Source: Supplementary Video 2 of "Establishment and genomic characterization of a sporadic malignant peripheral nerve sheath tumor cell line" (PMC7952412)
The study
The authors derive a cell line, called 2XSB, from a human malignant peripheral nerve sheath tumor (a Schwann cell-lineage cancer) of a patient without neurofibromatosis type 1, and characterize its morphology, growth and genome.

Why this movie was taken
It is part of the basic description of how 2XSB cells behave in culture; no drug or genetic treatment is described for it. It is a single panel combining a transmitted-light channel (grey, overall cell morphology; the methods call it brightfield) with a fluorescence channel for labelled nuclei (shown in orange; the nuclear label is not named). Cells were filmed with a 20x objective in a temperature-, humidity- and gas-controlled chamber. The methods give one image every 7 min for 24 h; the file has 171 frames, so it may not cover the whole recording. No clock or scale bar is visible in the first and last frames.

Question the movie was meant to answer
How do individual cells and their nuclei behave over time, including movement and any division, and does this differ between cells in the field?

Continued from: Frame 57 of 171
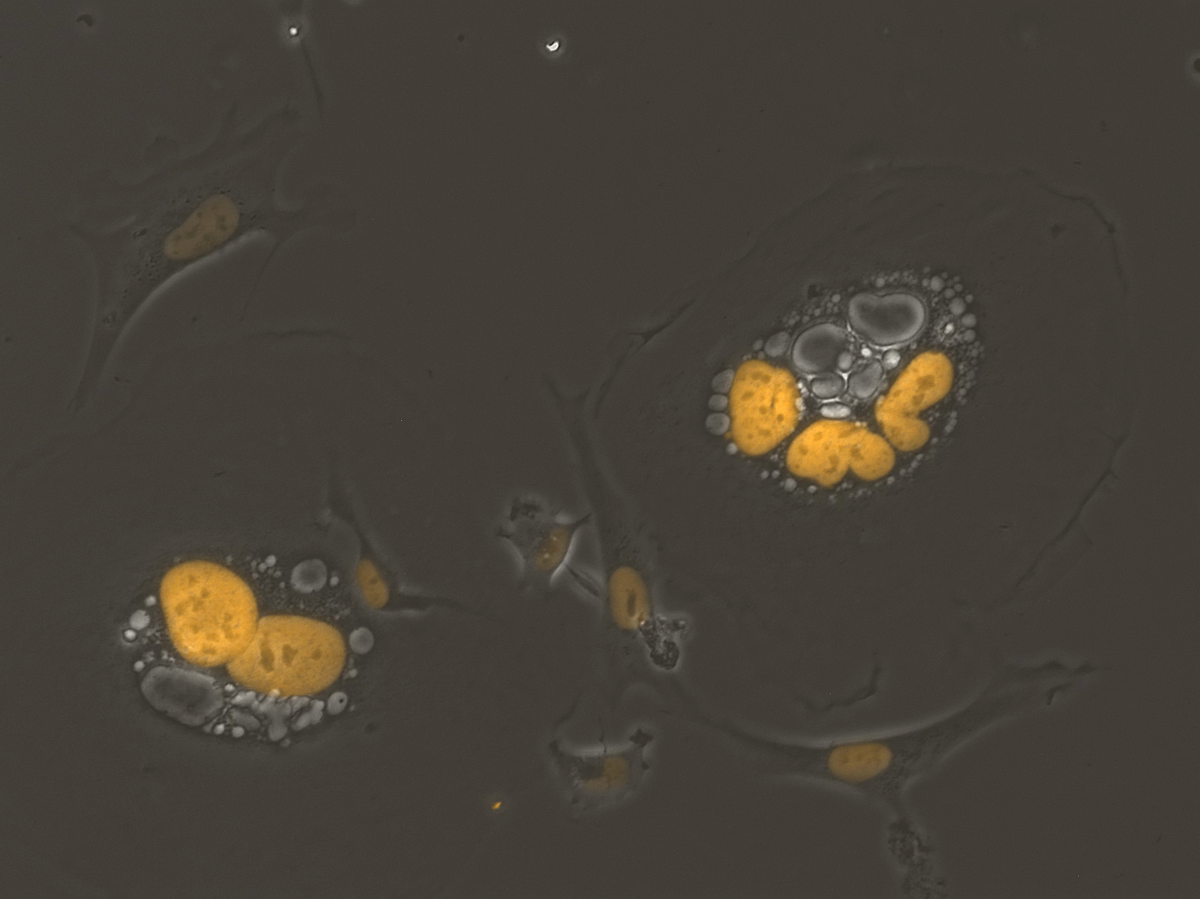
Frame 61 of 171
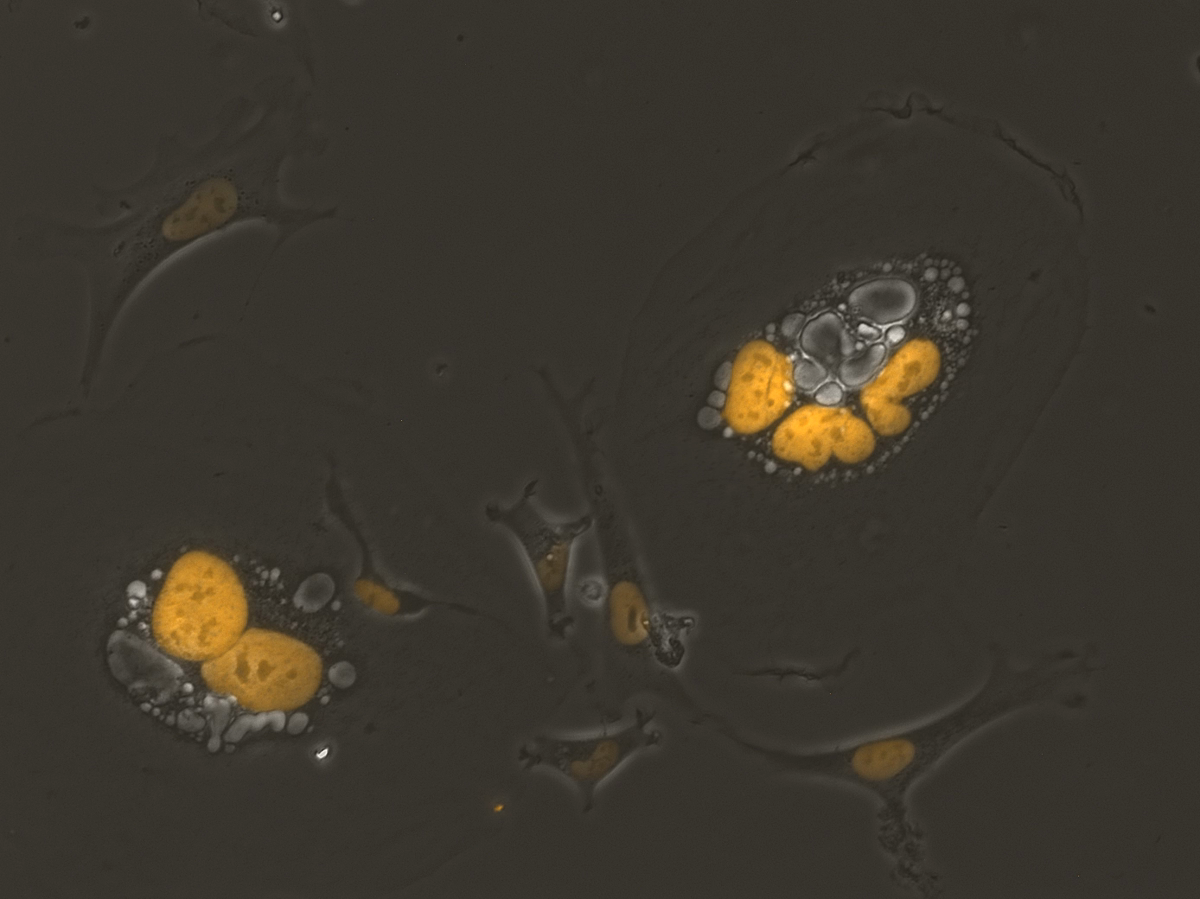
The two daughters are rebuilding their attachments as separate interphase cells. Over about half an hour each spreads from a compact shape into a concave-sided, angular cell with ruffles at its tips, where actin is probably extending the edge and new adhesions are forming. The upper daughter's trailing process toward its neighbor thickens, then gives way to a small round body that stays behind as the daughter sends a new protrusion downward. It is probably a shed, rounded-up piece of that process; a midbody remnant is possible but unproven.

The right giant's lamella pushes upward behind ruffles at its leading margin while its sides draw in, suggesting renewed but perhaps brief polarity. Another ruffle travels along what is probably its lower edge. Compartments in its center round up and press together between the nuclei. The left giant's nuclei and vacuoles keep drifting away from the slender cell, whose nucleus turns more crosswise. The lower right cell's nucleus advances along its body. No new division begins.

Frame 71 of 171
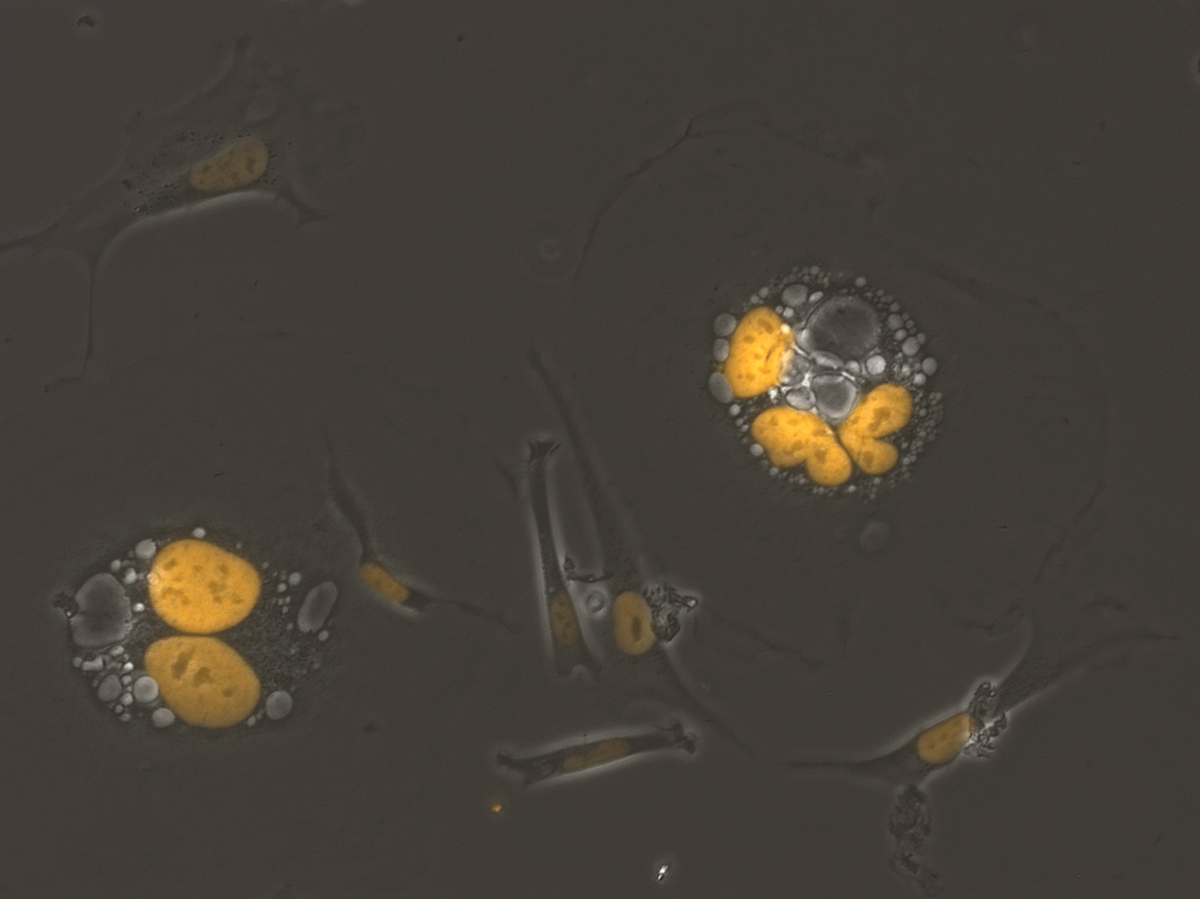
The daughters polarize while the right giant compacts its center. Both daughters change from angular shapes into slender, two-ended cells with ruffled tips and elongated nuclei, in keeping with Schwann lineage, probably as adhesion and actin concentrate at two opposite ends. The small round body between them stays put.

The right giant's oval perinuclear mass rounds up, mostly over about a quarter hour as the lower and far nuclei press together, and central compartments merge late into a larger vacuole. A dark, folded strand crosses the lamella below its nuclei for two frames, probably a ruffle on the upper surface, though a loose particle is possible. A pale round patch that already lay there faintly for an hour or more then stands out about three times more strongly. Because the patch came first, the strand did not create it, and fluid uptake by macropinocytosis is not shown.

The lower right cell pulls in its long process and its nucleus moves away from that side. A granular clump lands on its opposite process and reaches the nucleus within about 14 minutes, probably by retrograde actin flow.

The left giant's nuclei stack upright. Nothing divides.

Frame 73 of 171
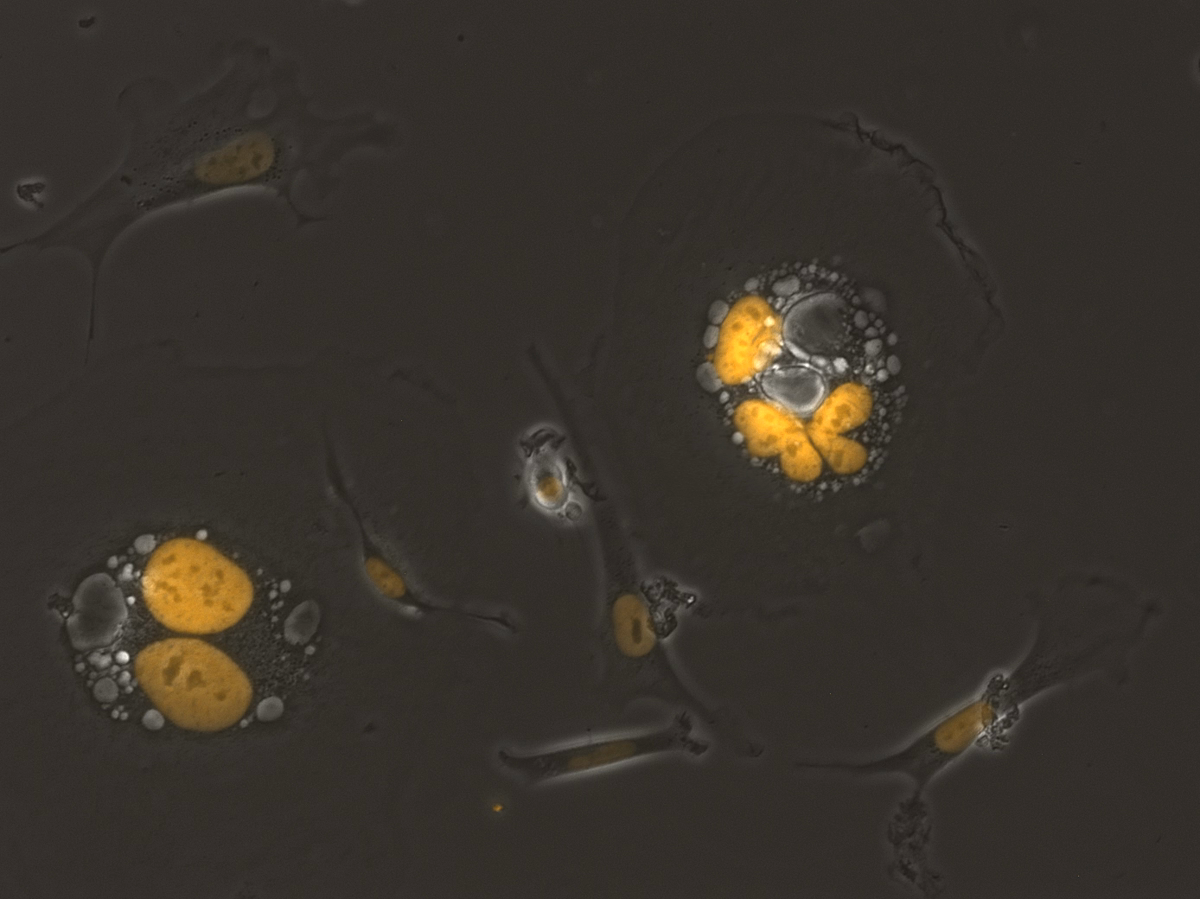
The upper daughter loses its hold at the rear and recoils into its ruffled front end. Its tail first tapers to a point as the nucleus edges forward; within the next frame the body and nucleus jump to the old upper tip and form a small, bright, rounded cell. Stored cortical tension probably pulled it in once the last rear adhesions gave way. Ruffles persist at the front, favoring abrupt retraction over mitosis only about three hours after its chromatin separated; early cell death is not excluded. The lower daughter stays stretched. The small round body I called shed was apparently still tethered, because it travels with the recoiling cell.

The right giant's far margin also pulls in, with ruffles along the upper far edge, and its nuclei shift toward the small cells. Its central compartments first press together, then appear as one vacuole, supporting stepwise fusion. The pale patch below stays in place as the nuclei move off and turns irregular, so it is probably tied to the lower membrane or the substrate rather than carried with the central vacuoles.

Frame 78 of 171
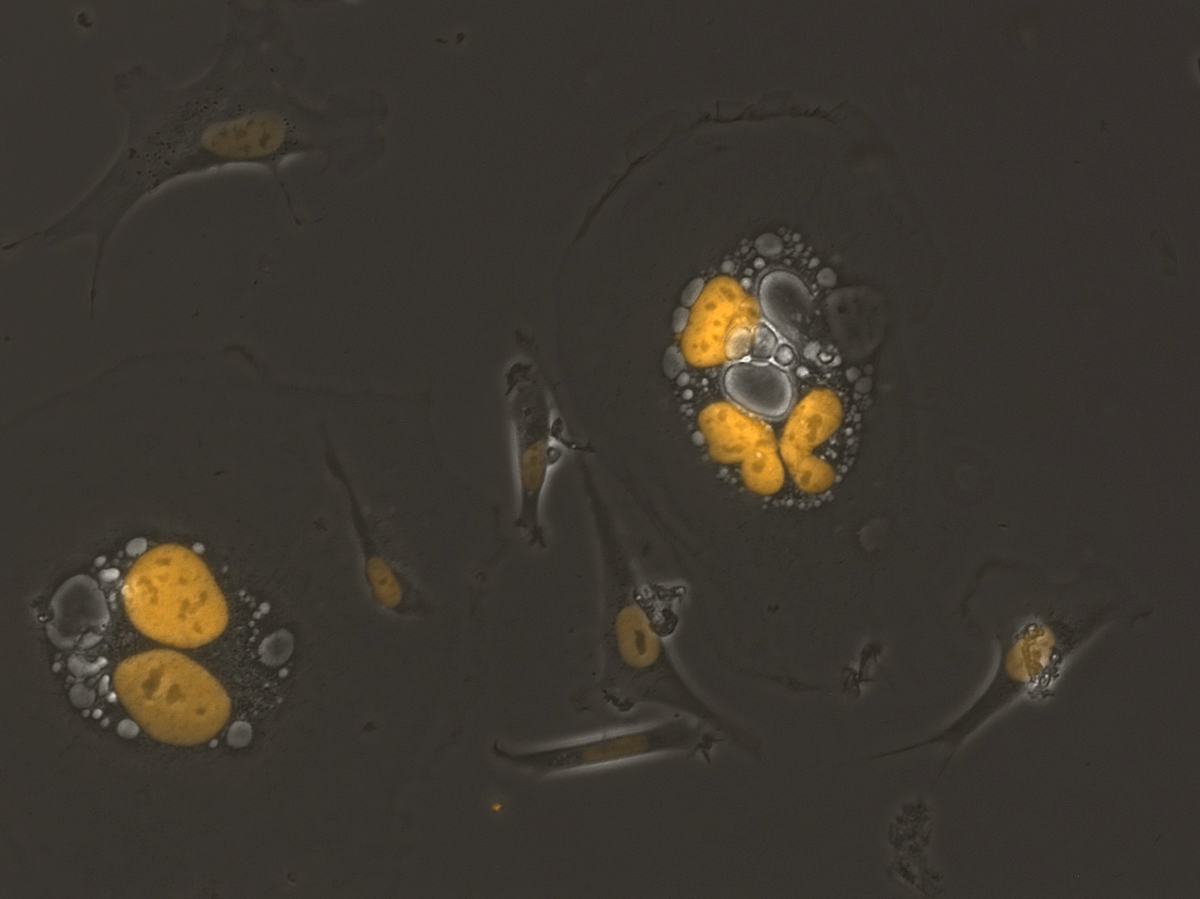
The upper daughter re-spreads within about 35 minutes, which supports my abrupt-retraction reading and argues against death or renewed mitosis. It stays compact for one more frame, then elongates downward with one smooth nucleus and ruffles at both ends, probably as new adhesions form. The slender cell beside the left giant does the reverse: its process toward the daughters recoils within one frame, leaving a ruffled stump, while its nucleus barely moves.

The lower right cell migrates away from the clump below, drawing out a fine, taut thread that still reaches it. Its nucleus advances under the carried clump, so clump and nucleus now overlap.

The right giant's nuclei and vacuoles shift toward the small cells as ruffles fade on the far edge and reappear on the near side, then the top. A large, pale compartment appears on its far side just as the upper vacuole narrows, suggesting splitting or fluid redistribution, though separate swelling is possible. The patch below the nuclei again stays behind. No cell divides.

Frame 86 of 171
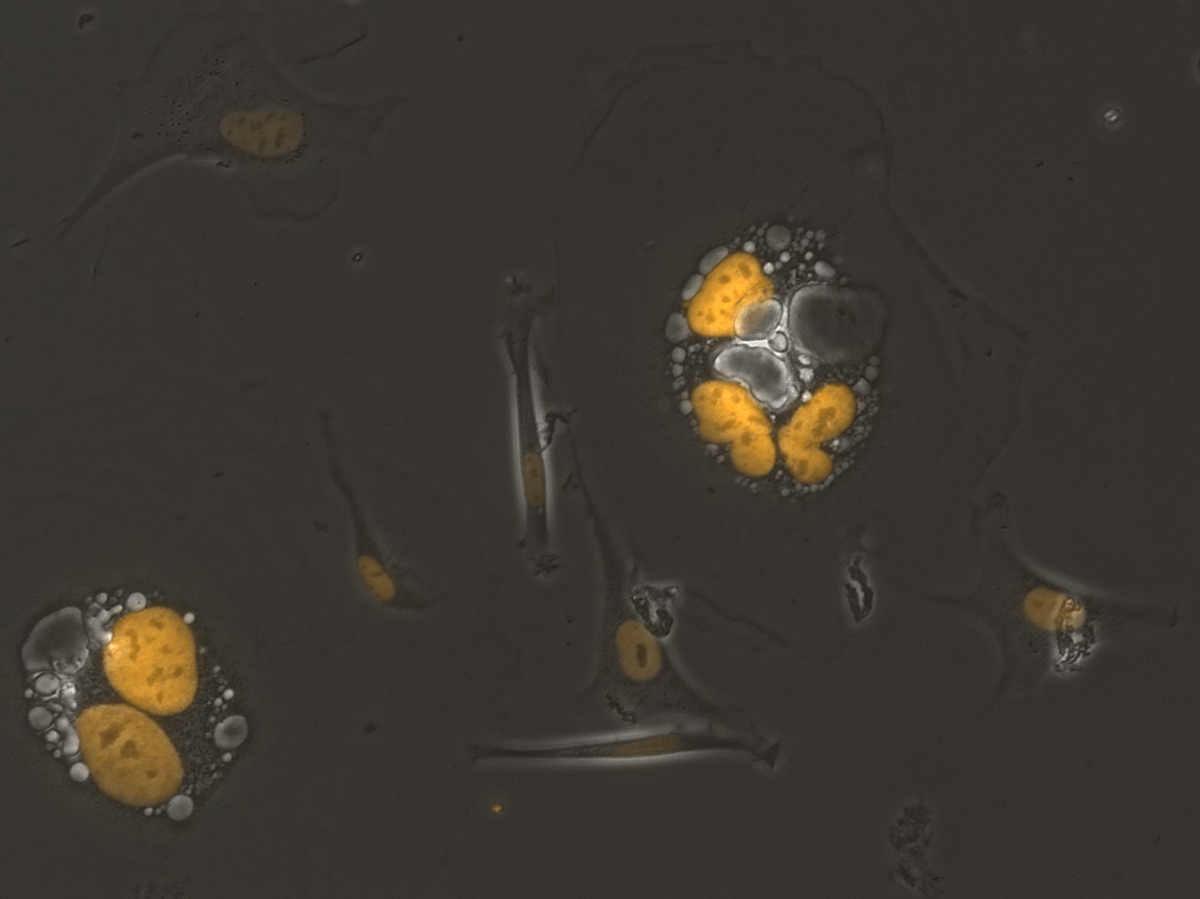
The left giant is migrating away from the small cells. Both nuclei and the flanking vacuoles move together over nearly an hour, with a slight turn, so a shared cytoskeleton probably carries them. The slender cell stays put as the giant moves off.

In the right giant, the pale compartment and the narrowed upper vacuole become one large vacuole within about three frames. They may have fused, or been lobes of one compartment all along, so my splitting reading is weaker. The lower vacuole crumples late, probably losing fluid, as small vesicles beside the upper nucleus coalesce. Ruffles travel down the far margin, the lamella extends upward and into a far-side corner, and the nuclei follow modestly upward.

The lower right cell's tail to the clump below stays taut, thins, then disappears as the cell spreads new edges, so its last rear hold has probably gone. Its nucleus advances past the carried clump. Both daughters stretch into long spindles with elongated nuclei. Nothing divides.

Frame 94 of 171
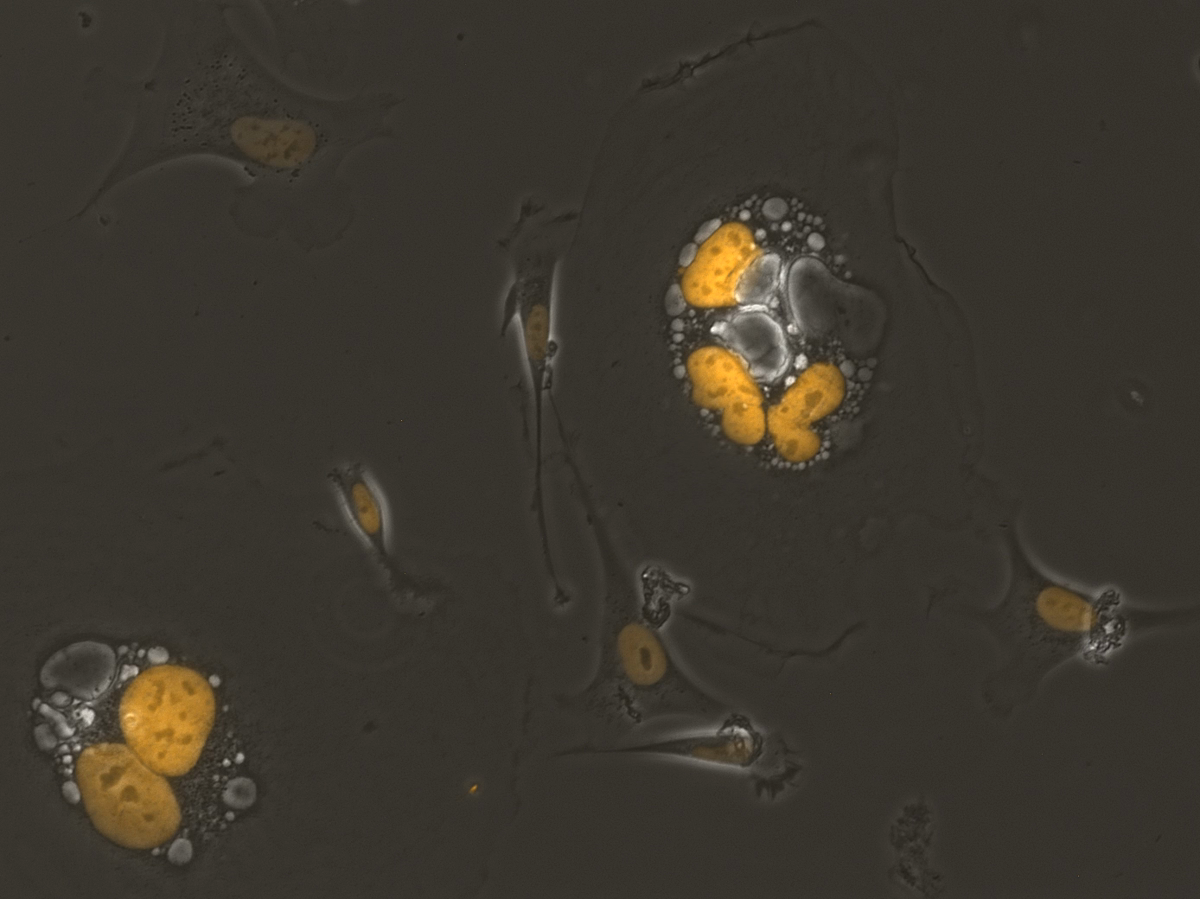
The small cells are now migrating front-to-rear, each in its own direction. The upper daughter turns from a two-ended spindle into a ruffled front with a long, thin tail. Over about 55 minutes its nucleus travels toward the front, fastest at the end, while the tail tip stays anchored. Actomyosin or microtubule motors probably pull or push the nucleus; one more loss of rear adhesion could produce another recoil.

The lower daughter captures a drifting granular clump at its ruffled tip. Its opposite process shortens, its nucleus shifts toward the clump, and the clump later reaches the nucleus. This repeats the delivery seen in the lower right cell and fits retrograde flow, though here nuclear advance contributes; uptake remains unproven. The slender cell leaves the left giant, its nucleus moving the opposite way to the giant's.

In the right giant, the far margin pulls in behind moving ruffles as the lamella and nuclei shift upward. Its large vacuole dents late while the central one rounds up, consistent with changing internal pressure or membrane tension. Nothing divides.

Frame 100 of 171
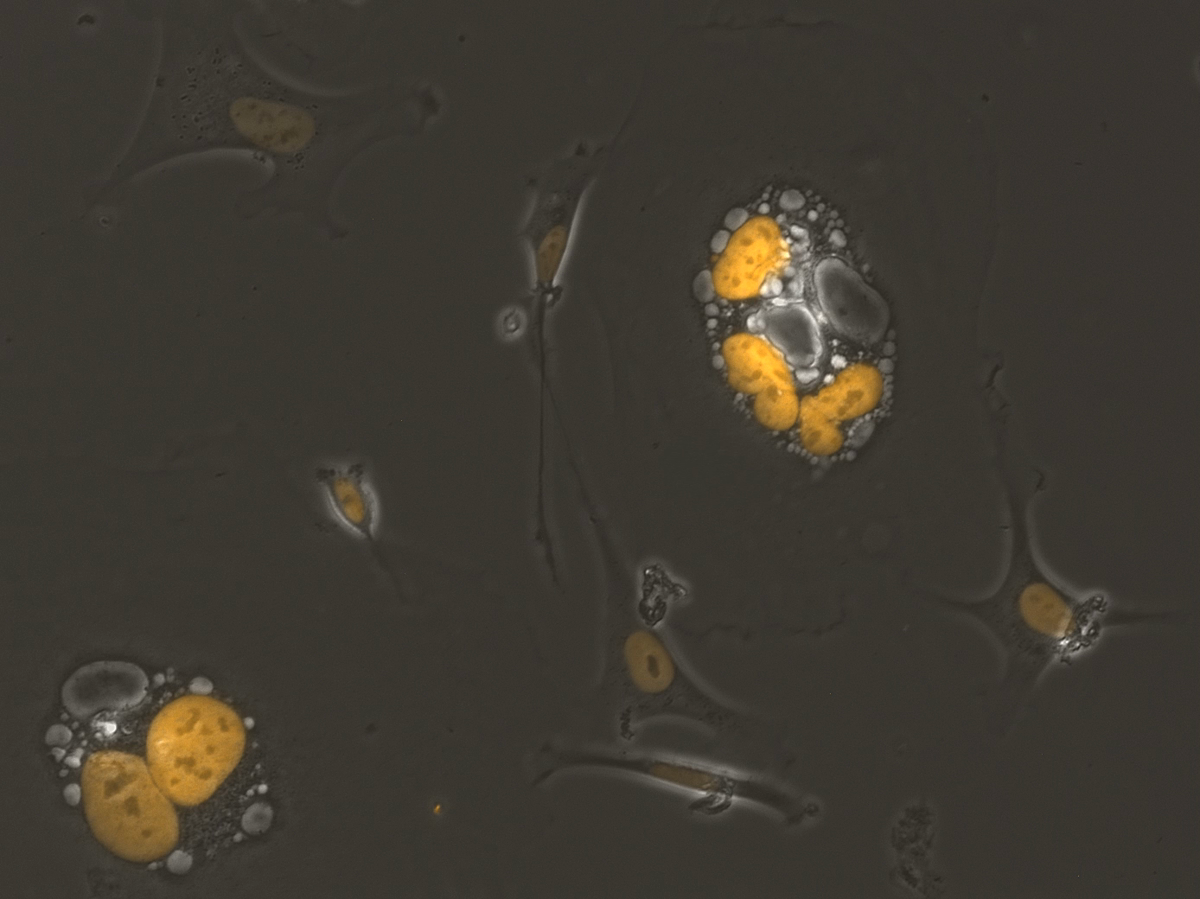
The right giant changes course. Its far margin spreads outward behind moving ruffles, then its nuclei, vacuoles and center shift that way together, away from the small cells. Its drift toward them has reversed, but the slow climb that has carried its nuclei upward by about the width of its perinuclear mass since the start continues. Meanwhile the vacuole beside its upper nucleus shrinks and gives way over about 20 to 30 minutes to bright small vesicles, probably by fission or fluid loss, while the dented large vacuole contracts into a smooth oval. Vacuole growth is therefore reversible here.

The upper daughter's nucleus keeps advancing while its tail tip stays anchored, and no recoil occurs. A side protrusion behind the front is replaced within one frame by a round body beside the cell, probably the retracted protrusion, though a passing particle is possible. The lower daughter loses its front-to-rear shape: its thin tail broadens into a second ruffled end and its nucleus moves back toward the middle, with the clump still attached. The slender cell's trailing process withdraws, leaving it compact. The left giant's nuclei also drift back toward the small cells. Nothing divides.

